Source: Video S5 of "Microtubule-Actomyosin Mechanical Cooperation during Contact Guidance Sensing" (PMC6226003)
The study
The authors place human carcinoma cells on collagen-coated surfaces carrying lines or nanoscale ridges and grooves, and test what microtubules, actomyosin contractility and actin-assembly factors do in the cells' response to these directional cues. Drugs are used to disturb each component.

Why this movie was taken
It appears to be the live record of cells with intact microtubules, for comparison with a companion movie of cells treated with nocodazole, which disrupts microtubules. The cells are most likely MDA-MB-231 breast adenocarcinoma cells. The image is transmitted light (DIC), grey scale, with no fluorescent marker, so microtubules and actin are not visible. It is a single panel; the fine vertical stripes across the field are the ridges and grooves of the substrate. The printed clock runs from 00:00:00 to 02:57:34 (hour:min:sec), 89 frames, on average about 2 min apart. Scale bar 100 µm.

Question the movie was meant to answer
How do the shape, edges and position of cells with intact microtubules behave over time on a nanogrooved surface?

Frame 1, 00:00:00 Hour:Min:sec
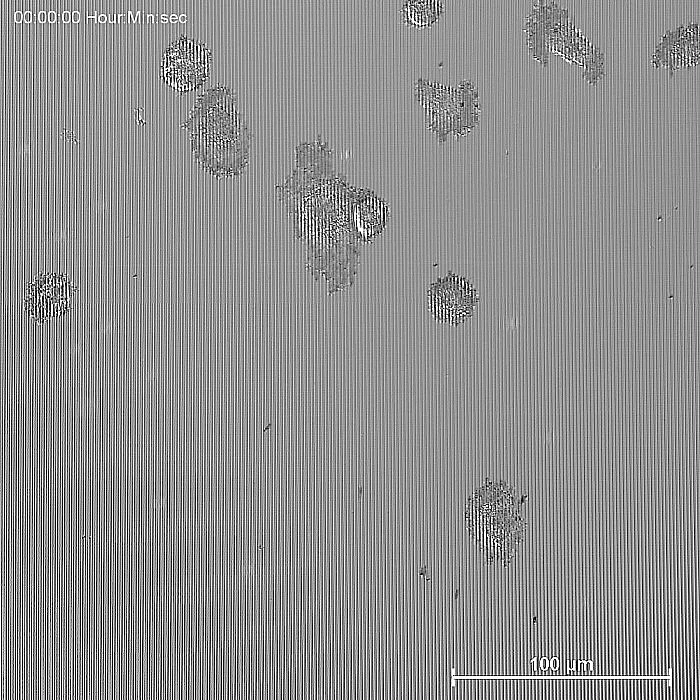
Carcinoma cells, probably MDA-MB-231, are sitting on collagen-coated ridges and grooves and have not yet committed to one shape or direction. Such cells grip collagen through integrins. Actin polymerisation pushes thin lamellipodia outward, and myosin II pulls on the adhesions and retracts the edges. From other work, ridges favour adhesions and actin bundles running lengthwise, so protrusions along the grooves tend to persist while those across them fail: contact guidance. Microtubules support long protrusions and restrain contractility, partly by sequestering the RhoA activator GEF-H1, which depolymerisation by nocodazole releases. Here microtubules should be intact, so the movie asks how far these cells spread, align and move with that system working.

At this moment the population is mixed. Several cells are compact discs about 22 µm across, thick and without a clear front, either still early in spreading or temporarily contracted; one frame cannot separate these. The largest cell has thin, ragged lamellae at both ends along the grooves, giving it a span of about 70 µm, with a rounded cell pressed against its flank. Others are only modestly elongated, and one stretched cell lies obliquely across the ridges, so guidance is partial. Actin and microtubules are unlabelled, so their arrangement must be inferred from cell shape.

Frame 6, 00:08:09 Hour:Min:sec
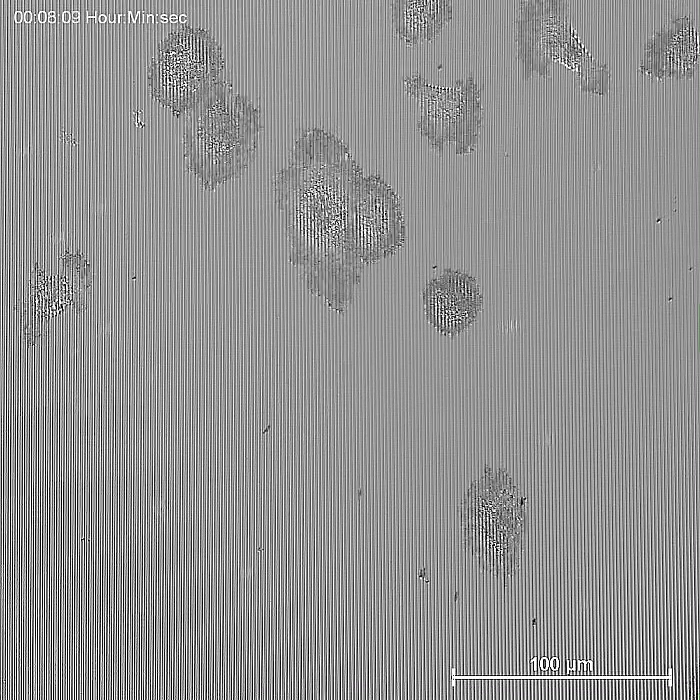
The cells are mainly spreading, with actin-driven lamellipodia outpacing myosin-driven retraction. The rounded cell on the large cell's flank loses its steep, refractile edge within about 4 min and flattens into a thin-rimmed cell, its free edge advancing roughly 1 µm/min. The upper disc likewise widens from about 23 to 34 µm and meets its neighbour. This supports early spreading (or re-spreading) for these discs rather than sustained contraction. The isolated disc spreads less, and already slightly more along the grooves (about 24 to 31 µm) than across them (about 23 to 27 µm).

Guidance differs between cells. The lone lower cell lengthens along the grooves from about 40 to 53 µm while barely widening, as expected if lengthwise adhesions stabilise its protrusions. The leftmost disc instead breaks symmetry, sending out lobes at opposite ends on an axis oblique to the ridges. The triangular cell advances on one side while its opposite edge stays concave between two corners, probably an actomyosin arc under tension. Cell bodies have hardly moved, so this is shape change rather than migration.

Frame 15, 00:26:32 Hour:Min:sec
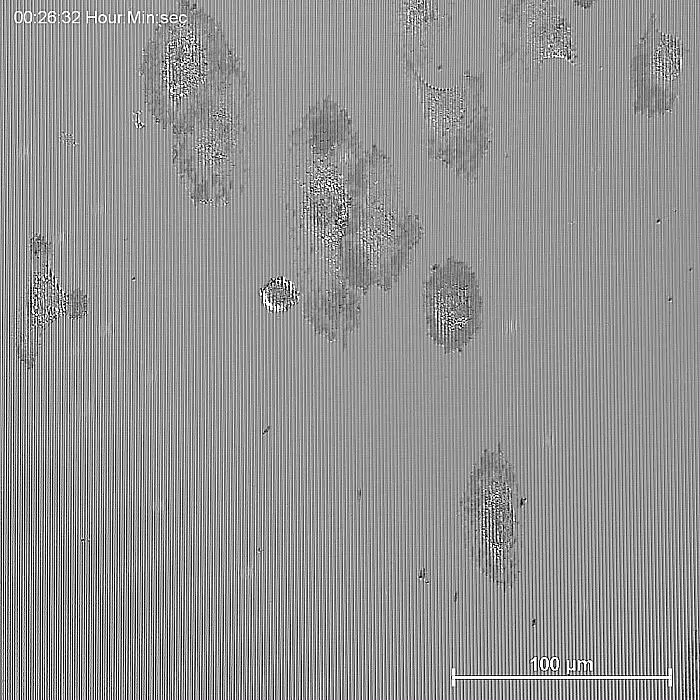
The grooves now act clearly on the spreading cells: their protrusions survive along the ridges and stall or withdraw across them. The isolated disc, only weakly biased earlier, lengthens from about 31 to 44 µm with its width unchanged near 27 µm. The lone lower cell reaches about 66 µm with little change in width, and the large cell extends both lamellae, from about 84 to 112 µm. Lengthwise adhesions probably stabilise these ends while lateral protrusions fail to gain ground; intact microtubules could support the extension, but this movie alone cannot test that.

The leftmost cell gives up its oblique lobe and swings into line, then sends out a new sideways lobe, so cross-groove protrusion is biased against rather than blocked. The oblique cell's tail thins and shortens sharply in the last 4 min, consistent with adhesion release under contractile tension.

A compact, refractile cell about 18 µm across appears beside the large cell, probably settling from suspension, which supports recent plating.

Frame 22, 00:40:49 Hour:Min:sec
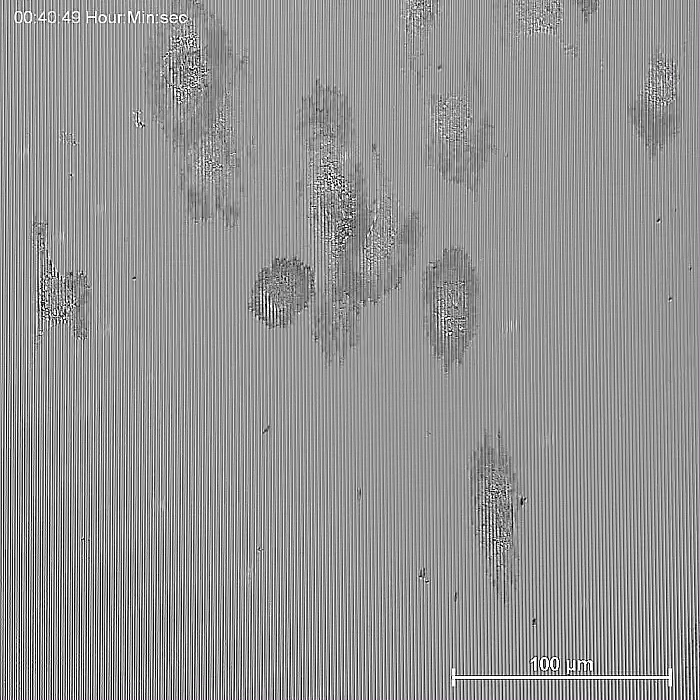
Spreading and guidance now appear as two stages of one process. The newly settled cell flattens almost isotropically, from about 18 to 24 µm across in 4 min, then more slowly to roughly 31 µm. Its lamellipodium advances across ridges as well as along them, so initial actin-driven spreading largely overrides the grooves here. Cells already spread keep polarising: the isolated disc lengthens from about 44 to 59 µm, the lone lower cell from 66 to 80 µm, and both narrow slightly. Lengthwise adhesions and flank contraction remain the likely cause.

Some cells now migrate. The upper-right cell extends its front along the grooves while its rear follows, carrying the body about 12 µm. The triangular cell loses its concave edge and corners late in the interval, consistent with adhesions yielding to myosin tension. The leftmost cell withdraws its lower tail and shifts toward its sideways lobe, which then extends along the grooves: a cross-groove protrusion can redirect a cell before aligning itself.

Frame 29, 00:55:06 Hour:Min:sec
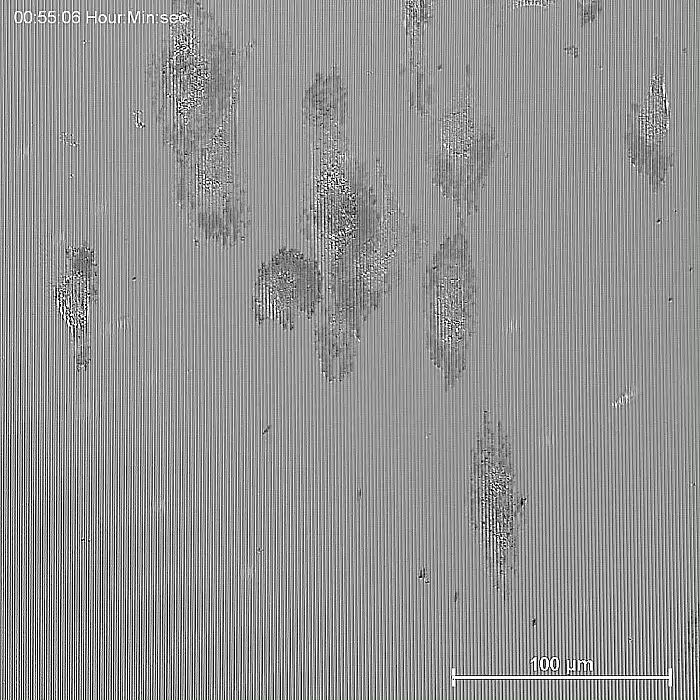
Spreading is giving way to polarised migration along the grooves. The leftmost cell resolves its conflict between two axes: it loses both ends of its old axis within about 8 min, the thin lower thread first and the longer upper process last, collapsing over about 4 min. Its body moves about 7 µm across the ridges into the former sideways lobe, which becomes a broad lamella at one end and a narrow, outgrowing process at the other. The lost adhesions probably yielded to myosin tension while actin assembly continued in the lobe.

The upper-right cell keeps its direction, its front advancing about 1 µm/min and its body following roughly 12 µm, with a thin rear. The isolated former disc lengthens from about 58 to 75 µm and narrows slightly, but extends at both ends, so it elongates without choosing a front.

The cell on the large cell's flank largely withdraws its cross-groove lamella, and its body begins to slide along the grooves beside the large cell. The newly settled cell now departs from isotropic spreading: its lamella is broadest on the side touching the large cell, while the opposite margin stalls and becomes ragged. Contact or internal polarity could explain this bias.

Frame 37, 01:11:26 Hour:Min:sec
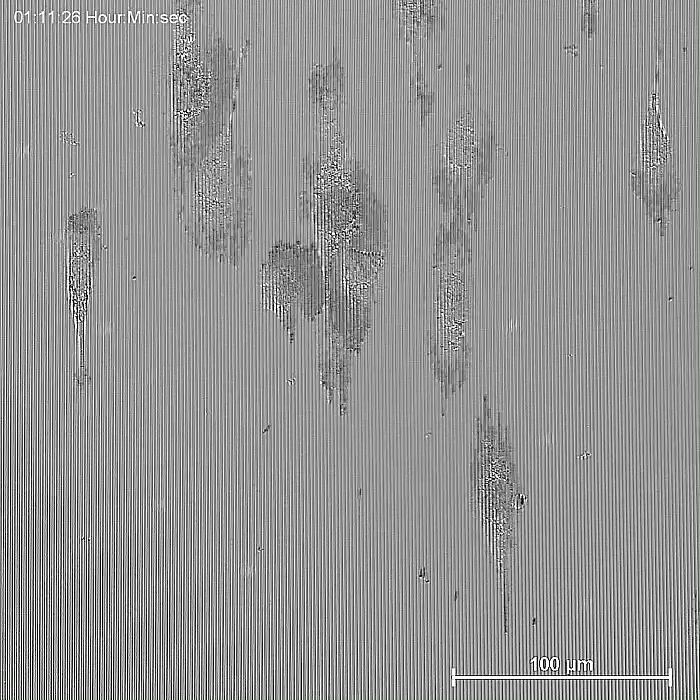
The polarising cells now divide into two behaviours: a broad front with a thin rear, or lengthening at both ends. The leftmost cell combines them. Its lamella advances about 17 µm along the grooves, near 1 µm/min, and its body follows about 12 µm. Short side lobes appear at the front but do not persist. Its rear tip, a small spread pad, moves about 6 µm the other way, mostly in the first 8 min, so its tail thins while both ends extend; adhesion and actin assembly at the pad are the probable cause. The upper-right cell likewise advances about 20 µm, with a thin tail.

The lone lower cell reaches about 110 µm. Its lower end narrows into a slender process whose tip advances steadily by about 16 µm, while its body moves several µm the other way. This is protrusion as well as drawing-out; intact microtubules could support such a process, but are unseen.

The newly settled cell stays fan-shaped, but its ragged margin begins extending along the ridges, so alignment trails spreading. The flank cell's remaining cross-groove lamella retracts, and its trailing margin suddenly becomes a sharp concave edge behind its body, probably a contractile arc. Its front meanwhile advances along the grooves beside the large cell, so it has become polarised.

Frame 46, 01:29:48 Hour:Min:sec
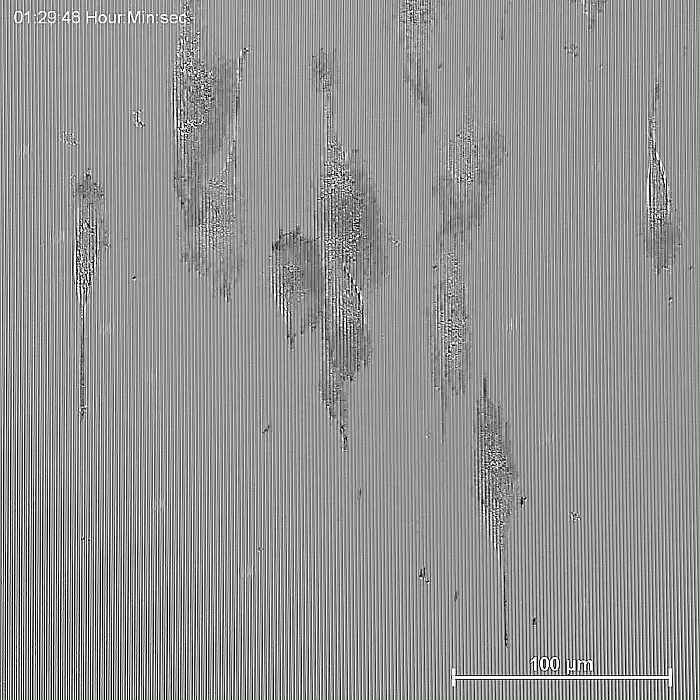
The polarised cells now show that their thin rear processes can behave differently. The leftmost cell advances its front about 17 µm along the grooves and moves its body roughly 9 µm, yet its rear tip moves about 15 µm the other way. Its tail is therefore extending faster than before as well as being drawn out. Actin assembly at the tip, supported by intact microtubules, is a probable cause, but neither is visible.

The upper-right cell instead translocates: its front advances about 17 µm, its body follows and narrows, and its faint rear thread comes forward by roughly 10 µm, consistent with adhesion release under myosin tension. The lone lower cell lengthens at both ends, from about 110 to 122 µm, but its body moves about 7 µm toward the upper end, so it too is acquiring a direction.

The flank cell moves along the grooves past the large cell. Its lamella advances about 13 µm ahead of its body, and the sharp concave edge stays behind it, so a probable contractile rear and a protruding front are now clearly separated.

The newly settled cell continues its delayed alignment. Its free flank withdraws about 5 µm while its ends extend along the ridges, although its fan against the large cell persists.

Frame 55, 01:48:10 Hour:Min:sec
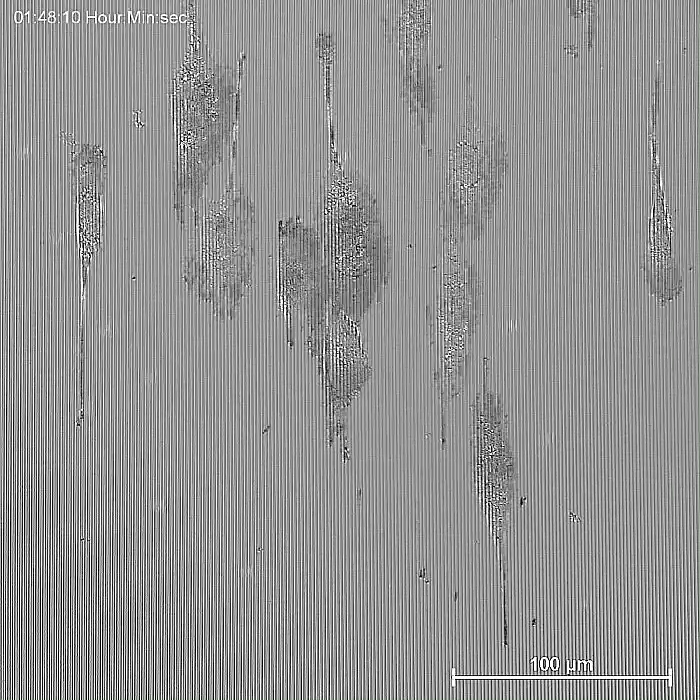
The cells are building polarity around broad lamellae and long, thin processes aligned with the grooves, and several bodies now move away from one end. The large cell shows this best. Its body withdraws about 14 µm from its upper end while that tip, still a small spread pad, advances about 7 µm the other way, so the lamella between becomes a slender neck. Adhesion and actin assembly probably hold and advance the pad as myosin draws in the neck; intact microtubules may brace it, though they are unseen. The flank cell keeps its concave rear edge and advances its front about 12 µm, so its body lies increasingly beyond the large cell's lower end.

The cell below the upper disc replaces a jagged front with a rounded lamella about 30 µm wide and advances roughly 8 µm, its thin rear moving only slightly. Cross-groove width is therefore compatible with groove-directed movement.

The leftmost and upper-right cells advance their fronts about 12 and 14 µm. The leftmost rear tip gains a further 5 µm or so, then stops. The upper-right cell's rear no longer clearly follows, so its release was episodic. The lone lower cell's upper tip gains about 10 µm while its lower tip stays fixed.

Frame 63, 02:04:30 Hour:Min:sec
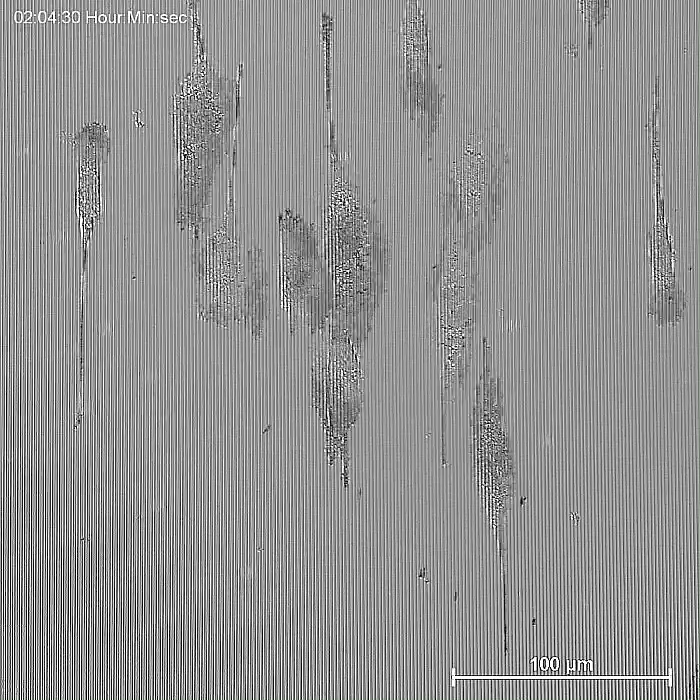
The cells keep lengthening along the grooves, but their narrow rear ends show that protrusion and anchorage can alternate. The leftmost cell's front and body each advance about 11 µm while its rear tip, which was extending earlier, now stays nearly fixed, so its tail is probably drawn out against persistent adhesions. The upper-right cell moves its front about 9 µm and its rear about 6 µm, renewing the partial following that had paused, probably as adhesions yield to myosin tension.

Elsewhere long processes still grow: the large cell's upper pad advances about 9 µm as it narrows, the isolated former disc's slender lower process gains about 10 µm, and the lone lower cell reaches about 146 µm, mainly by extending its upper end. Intact microtubules may support these processes, but they remain unseen. The former flank cell advances another 12 µm or so and now leads beyond the large cell's lower end.

The cell below the upper disc first broadens and flattens its lamella, then shifts its protrusion into a side lobe toward the large cell's neighbour as the opposite side thins. Grooves therefore guide its overall travel without fixing where actin-driven protrusion occurs along its front.

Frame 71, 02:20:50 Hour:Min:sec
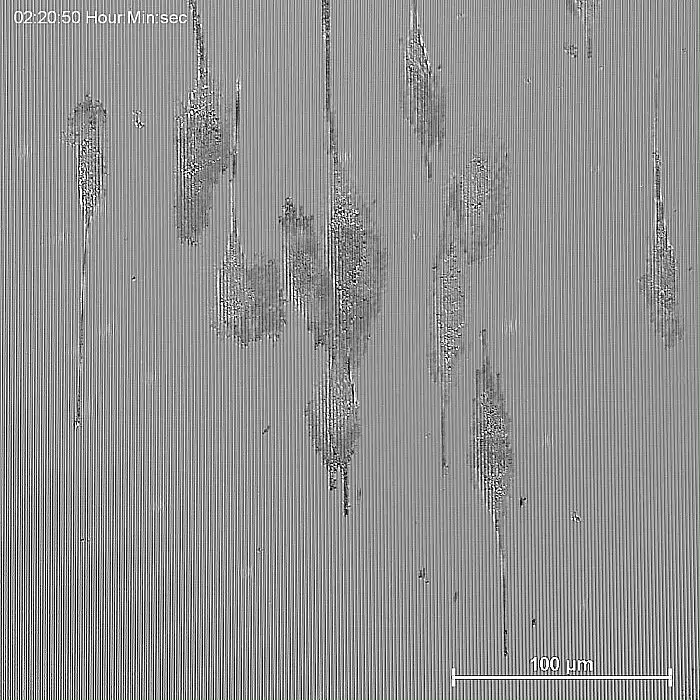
The cells now steer by competition between lamellae, clearest in the cell below the upper disc. Its side lobe advances steadily by about 8 µm across the ridges until it reaches the large cell's neighbour. The opposite margin withdraws about 6 µm, mostly in the last 4 min, and its body shifts toward the lobe. Its rear tip also comes forward about 6 µm. Actin assembly has probably concentrated in the winning lobe, while myosin pulls in the weaker margin and rear. No collapse follows contact yet.

Rear anchorage still differs between cells. The leftmost cell's front and body advance about 11 µm with its rear tip fixed, supporting a drawn-out tail. The lone lower cell barely lengthens, but its body moves several µm away from its fixed lower tip, so here the process lengthens without tip growth. The upper disc's rear narrows into a neck as its front advances about 4 µm, so it too is becoming polarised. Intact microtubules may support these thin tails, but remain unseen.

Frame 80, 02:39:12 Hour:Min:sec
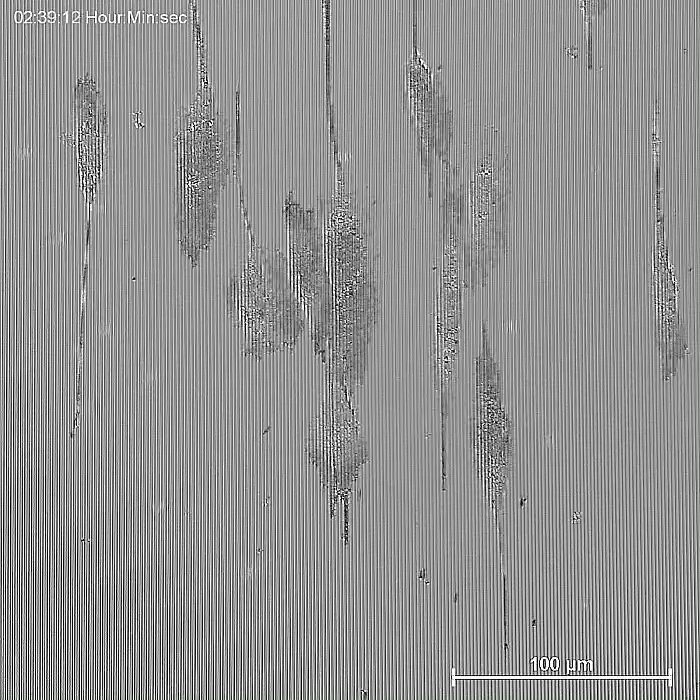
The cell below the upper disc now turns its sideways protrusion into movement. Its body shifts about 7 µm across the ridges and 6 µm along them, its losing margin retracts and its rear tip follows about 5 µm. The tail now bends obliquely toward the displaced body, suggesting myosin tension carried across the grooves. The winning lobe stays pressed against the large cell's neighbour without collapsing, so contact has not visibly triggered repulsion.

Other fronts keep to the grooves: the upper disc's advances about 10 µm as it tapers, and the upper-right cell's about 15 µm, its rear following roughly 10 µm. The former flank cell, having moved past the large cell, advances its front about 15 µm and carries a pair of slender processes ahead of it, the longer gaining about 12 µm.

The leftmost cell briefly raises a side lobe, then loses it as its front narrows and advances about 10 µm. Its rear tip again creeps away, about 4 µm in the last few minutes, so anchorage there was only temporary; renewed actin assembly, perhaps supported by intact microtubules, is likely. The lone lower cell keeps nearly the same length while its body moves about 5 µm toward its upper end.

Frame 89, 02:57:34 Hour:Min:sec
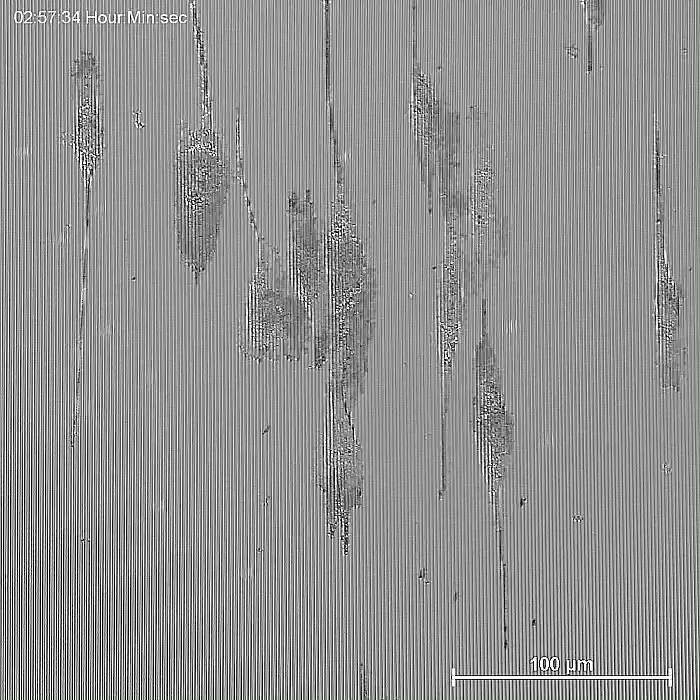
By the end of the record, cells with presumably intact microtubules remain strongly aligned yet dynamic, with persistent fronts and long, thin processes. The leftmost cell advances its front and body about 11 µm while its rear tip creeps roughly 4 µm the other way. This supports renewed outgrowth of its tail, probably by actin assembly. The lone lower cell resumes lengthening, to about 159 µm, by extending its upper tip while its lower tip stays fixed.

The cell below the upper disc continues shifting across the grooves toward its neighbour. Its rear follows about 8 to 10 µm, its outer margin withdraws overall, and its lengthwise front nearly stalls. Its turn began before contact, so the neighbour did not start it, but may now be impeding it; no collapse is visible. The upper-right cell's rear gains about 7 µm on a front that slows to about 4 µm, consistent with adhesion release under myosin tension. The former flank cell's front also slows, gaining about 8 µm.

Grooves thus bias shape and travel without forbidding sideways movement; the role of microtubules requires the nocodazole comparison.

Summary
Carcinoma cells grip the ridges, push out lamellae, probably by actin assembly, and retract weaker edges, probably by myosin tension; protrusions along the grooves last longer. At 00:00:00 many cells are compact discs or only modestly elongated. They spread first: a newly settled cell flattens almost isotropically by 00:40:49, while cells already spread lengthen along the grooves. From about 00:55 many become polarised, with a lamella leading and a thin process behind. The upper-right cell's front advances roughly 110 µm between 00:40:49 and the end, about 0.8 µm/min, and its rear follows in episodes. The cell that began on the large cell's flank forms a sharp concave rear at 01:11:26 and then travels past the large cell, its front gaining about 75 µm by the end. The leftmost cell stretches to about 180 µm by 02:57:34. The lone lower cell reaches about 160 µm, its body moving about 20 µm toward its upper end after 01:29:48 while its lower tip stays nearly fixed. Cross-groove protrusions still occur: from about 02:00 the cell below the upper disc steers sideways and meets a neighbour. Adhesions, actin, myosin and microtubules are unlabelled, so their roles are inferred.

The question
Cells with presumably intact microtubules change from discs into strongly aligned, elongated cells. Their leading edges stay active, and most stay broad; trailing processes become thin, and many bodies move along the grooves. Sideways lobes form but usually retract or realign. The frames at 00:00:00, 00:40:49, 01:29:48 and 02:57:34 show this sequence. The descriptive question is answered clearly, although for about a dozen cells, some of them leaving or entering the field. The role of microtubules is not answered: they are invisible, and no nocodazole-treated cells appear here. In an uncaptioned companion movie on similar grooves, cells stay oval without long tails for 1 h 47 min, but its treatment is not stated. Because early changes mix spreading with guidance, the comparison should match cells by time since plating.

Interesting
1. Grooves set an axis but not a direction. The leftmost and upper-right cells travel in opposite directions (01:29:48 to 02:57:34), and the lone lower cell's body moves the leftmost cell's way while the former flank cell moves the other. Polarity may arise within each cell. The observation is firm, the cause uncertain. Tracking many isolated cells with a Rac or centrosome reporter would test it.

2. The leftmost cell's rear tip moves about 34 µm backward between 00:55:06 and 02:57:34, nearly all of it before 01:48, then pauses for about 45 min and resumes. Its front meanwhile advances about 90 µm the other way. The tail may be a second, intermittent protrusion rather than a passive tether. I am confident of the movement, less so of the mechanism. Imaging actin, paxillin and microtubule plus ends there, with local drug or laser disruption, could separate the two.

3. The cell below the upper disc moves sideways into a neighbour and stays pressed against it without visible collapse (02:20:50 to 02:57:34), although it began to turn before touching. This could mean weak contact repulsion, or chance steering; one case gives low confidence. Scoring many collisions, with membrane labels and blocked cell–cell adhesion, would help.

